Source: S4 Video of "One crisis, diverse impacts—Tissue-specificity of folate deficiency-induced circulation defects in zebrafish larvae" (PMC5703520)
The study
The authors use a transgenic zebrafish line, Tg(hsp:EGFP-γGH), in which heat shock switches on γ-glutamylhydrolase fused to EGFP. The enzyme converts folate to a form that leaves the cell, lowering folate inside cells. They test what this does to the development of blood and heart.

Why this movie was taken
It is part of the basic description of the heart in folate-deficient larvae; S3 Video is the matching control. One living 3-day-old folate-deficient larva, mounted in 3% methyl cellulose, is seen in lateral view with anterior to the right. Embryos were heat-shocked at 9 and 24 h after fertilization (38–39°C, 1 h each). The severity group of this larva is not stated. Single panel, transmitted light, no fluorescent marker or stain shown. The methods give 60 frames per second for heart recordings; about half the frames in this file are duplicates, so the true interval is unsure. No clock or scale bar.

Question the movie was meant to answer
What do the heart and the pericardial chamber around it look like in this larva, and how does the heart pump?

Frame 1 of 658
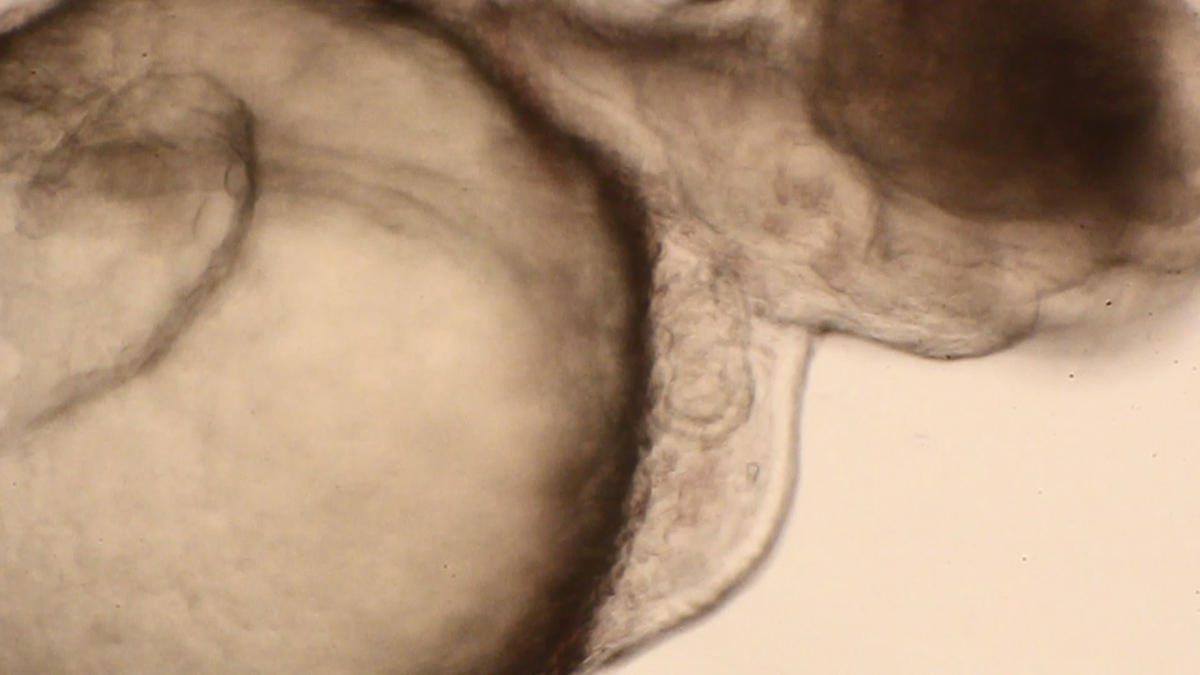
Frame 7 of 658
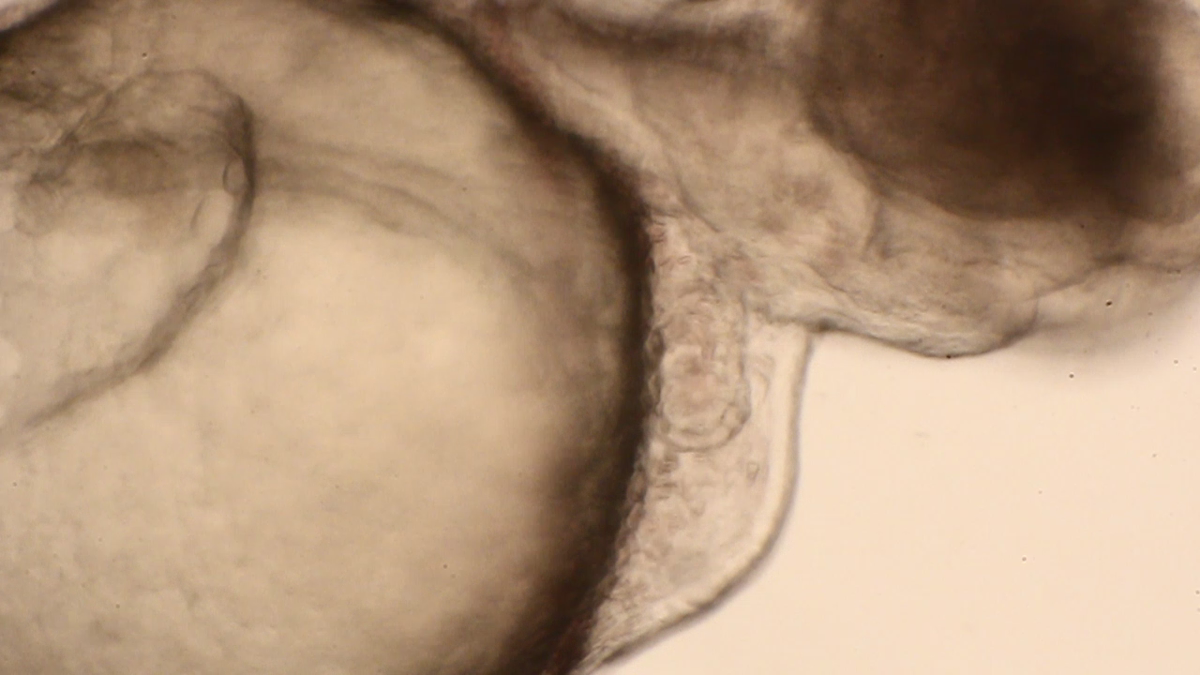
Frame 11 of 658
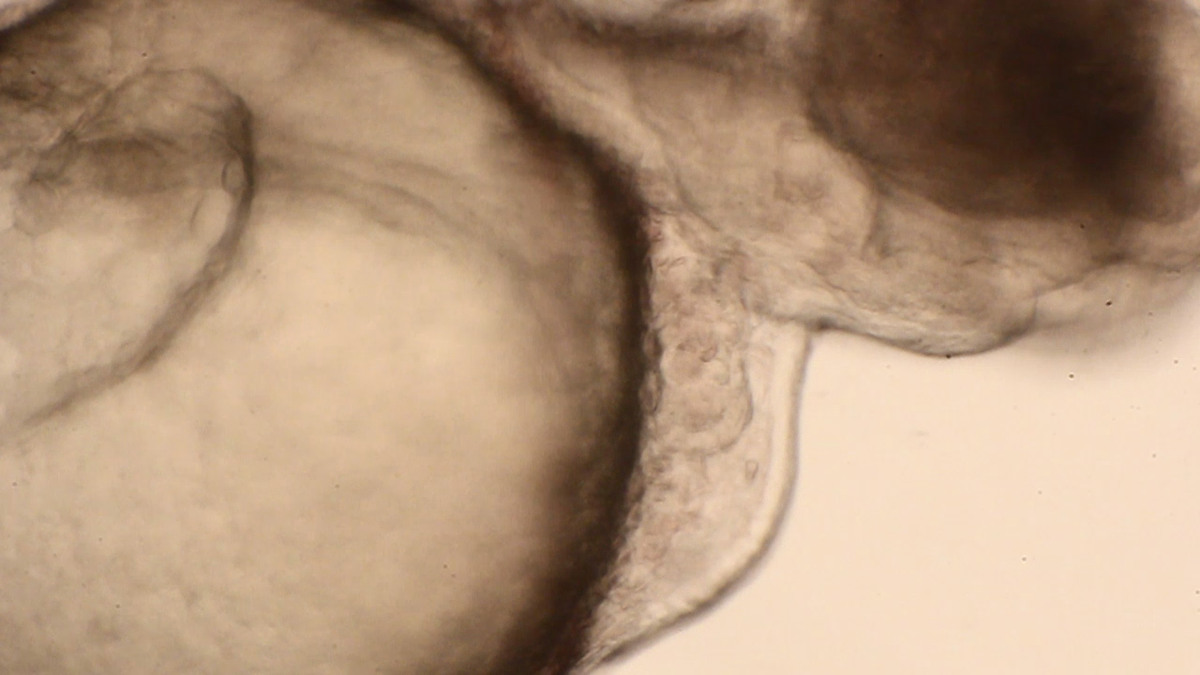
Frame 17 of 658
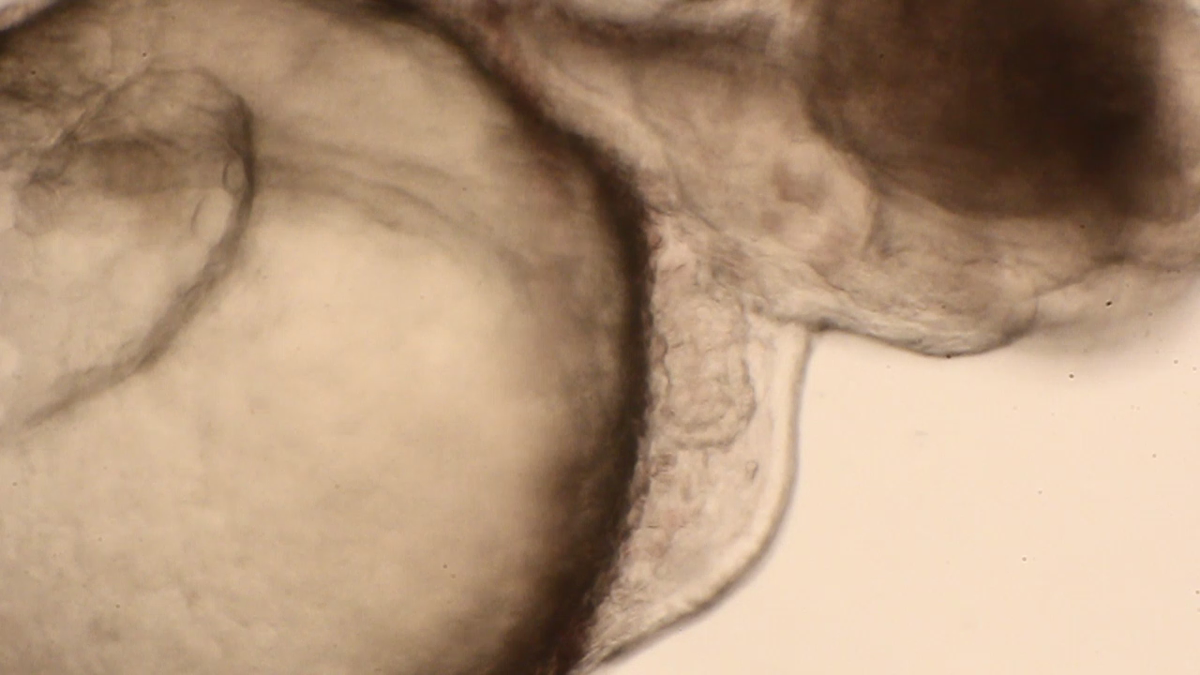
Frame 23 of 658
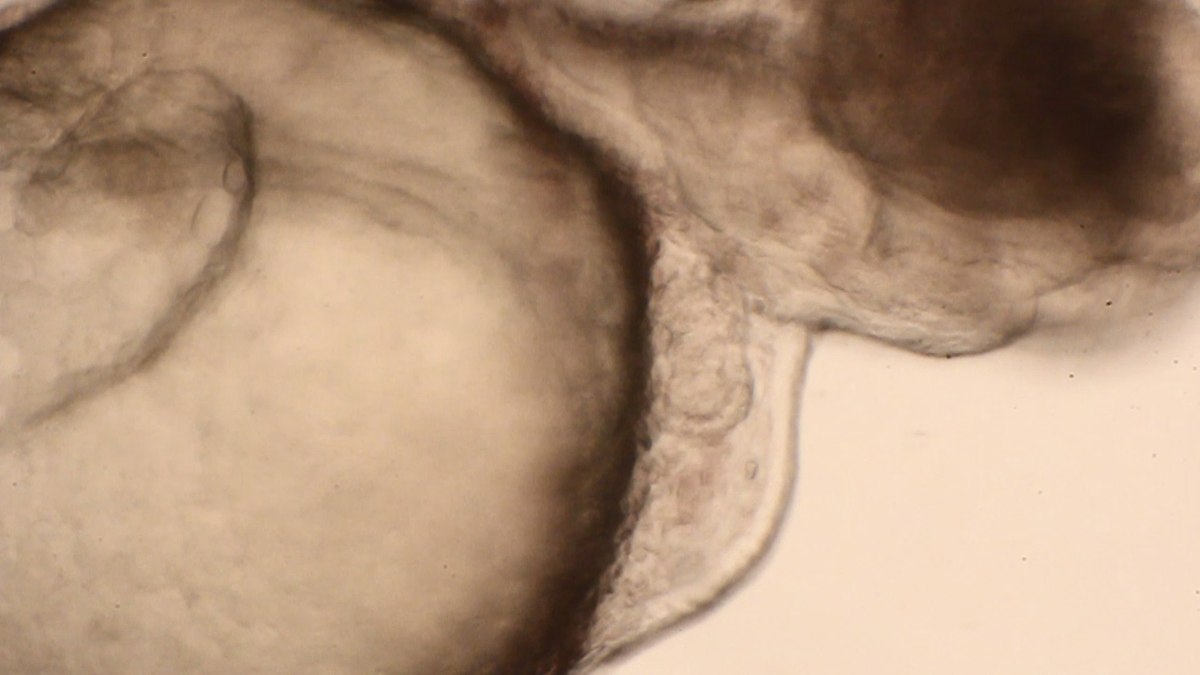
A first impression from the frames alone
Red cells clear the ventricular tip and collect dorsally before the wall visibly shortens. Seen: tint enters the tip, then gathers mid-lumen and dorsally while the chamber is still lengthening, leaving the tip pale in several beats. Established: flow in a heart this small and slow is dominated by viscosity, so a bolus cannot coast far. That weakens my note 2 explanation (momentum). Inference: either the atrium keeps pushing cell-poor plasma in behind an early cell-rich slug, or shortening begins near the tip or out of plane and travels dorsally. The elongated chamber would then act partly as a through-flow tube during filling.

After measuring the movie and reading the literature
Blood leaves the tip before its outline shortens
In one folate-deficient fish larva, red cells passed in order from the tip of a nearly straight heart chamber to its far end in 23 of 28 beats, and the tip paled before its outer outline began to shorten in about 21-24 of 28, while the inner contour there had usually already turned back; why this happens was not tested.

Two tests are missing. The control's outline could not be tracked, so I cannot say whether early clearing is special to this larva. And one unlabelled focal plane cannot show the cause.

What is seen is a nearly straight heart. A ventral chamber on the yolk reddens, then the region below the tip, the tip, mid-lumen and dorsal end, in that full order in 23 of 28 beats. The background does not pulse, so this is not a camera effect.

The first reader was right that the tip pales while the outer outline still lengthens: the tip's redness peaks before the outer tip reaches its limit in 23 of 28 beats (21-24 of 28 in three separate column bands). Mid-lumen redness also peaks first, in 25 of 28. Two parts of the title fail. Dorsal redness peaks after the outline turns in 25-26 of 28 beats. And the tip holds little tint, under a third of the mid-lumen peak.

The outline seems to be a late clock. The inner contour at the tip turns back before the outer one in 25 of 28 beats by one tracker, and in 24, 23 and 20 of 28 by column band. The gap between them widens in 25-28 of 28; optical flow of the averaged beat agrees. This fits the reader's idea of activity starting near the tip. But redness peaks before the inner contour turns in 22-25 of 28 beats, so narrowing does not start the clearing. A short packet of cells followed by paler blood fits that step better. Side walls showed no clear travelling contraction, and harmonic timing shrinks the lag. Cells passing out of plane are not excluded.

In the lateral control, cells reach the apex after mid-ventricle in 27 of 27 beats, opposite to this larva (25 of 28 tip first). An inferred reason is geometry: the control apex is off the flow path, whereas this tip is probably the inlet. With one animal each, folate cannot be blamed. Dorsal movies do not resolve a tip.

The paper reports faulty looping, smaller chambers and a narrow canal, and measures outlined area. S1 Fig shows vessels only, and the S1 File passages list rates and areas. Transit timing was not found. The nearest known work describes ventricular contraction spreading from the apex at 3-5 days (PMC8284633); linear hearts after folate block are also known (PMC3410756). What is new is the timing in one malformed heart: real, modest and unexplained.

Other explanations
1) Cell-rich packet then cell-poor plasma pushed in by the atrium, alone. For: tint leaves the tip before its inner contour turns (22-25/28); the ventral redness is spent by bin 9; the paper reports fewer erythrocytes. Against: does not predict the early inner turn. Plasma is unlabelled, so untested. About 25%.
2) Projection or focus: cells pass behind the tip, or the inner contour is another structure. For: weak tip tint; red column with a sharp lower limit near y=183; single focal plane. Against: a weak tip peak in its proper place, below-tip before tip in 27/28 and tip before mid in 25/28. Untested; about 23%.
3) Momentum. Established low-inertia flow; PMC3751826 gives inflow Womersley values 0.11-0.20. About 2%.
4) Camera, drift or exposure artefact. Redness is a ratio, background does not pulse, order holds in 23/28 beats; rejected.

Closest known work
Nearest: PMC8284633 (opened by passages), 3-5 dpf zebrafish with wall motion and blood cells imaged together; ventricular contraction is stronger near the apex and propagates from the apex. Same: activity begins at one end while cells are followed. Differs: 3D, labelled; the passages read concern no folate loss.
Left as new: only the per-beat order and the inner-before-outer lag in one poorly looped folate-deficient heart.
PMC3751826 (opened by passages): peristaltic tube heart at 20-30 hpf, atrium then ventricle; younger and normal.
PMC6463132 (opened by passages): review; inner jelly layer thickest at end-systole and closes the lumen; chick examples in the passages read.
PMC3410756 (opened, one passage returned): methotrexate gives linear hearts or incomplete looping; no flow timing in that passage.
PMC3790852 and PMC2773122 (opened by passages): red-cell velocity, reversing flow; no tip clearing in passages read. PMC8773176: search opening only.

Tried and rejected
Control apex outline tracking failed, so no claim is made about control shortening; my earlier statement that cells stay in the control apex into early emptying is withdrawn. In the control the apex also peaked after the base in 23 of 27 beats (apex before base 4/27, median 0.8 kept frames). Side-wall narrowing at three levels was too small and faint (1-4 px). A yolk-edge width threshold was dropped. First-harmonic timing weakened the inner/outer lag. S5 and S6 did not resolve a tip. Absolute time not used because the frame interval is unsure.

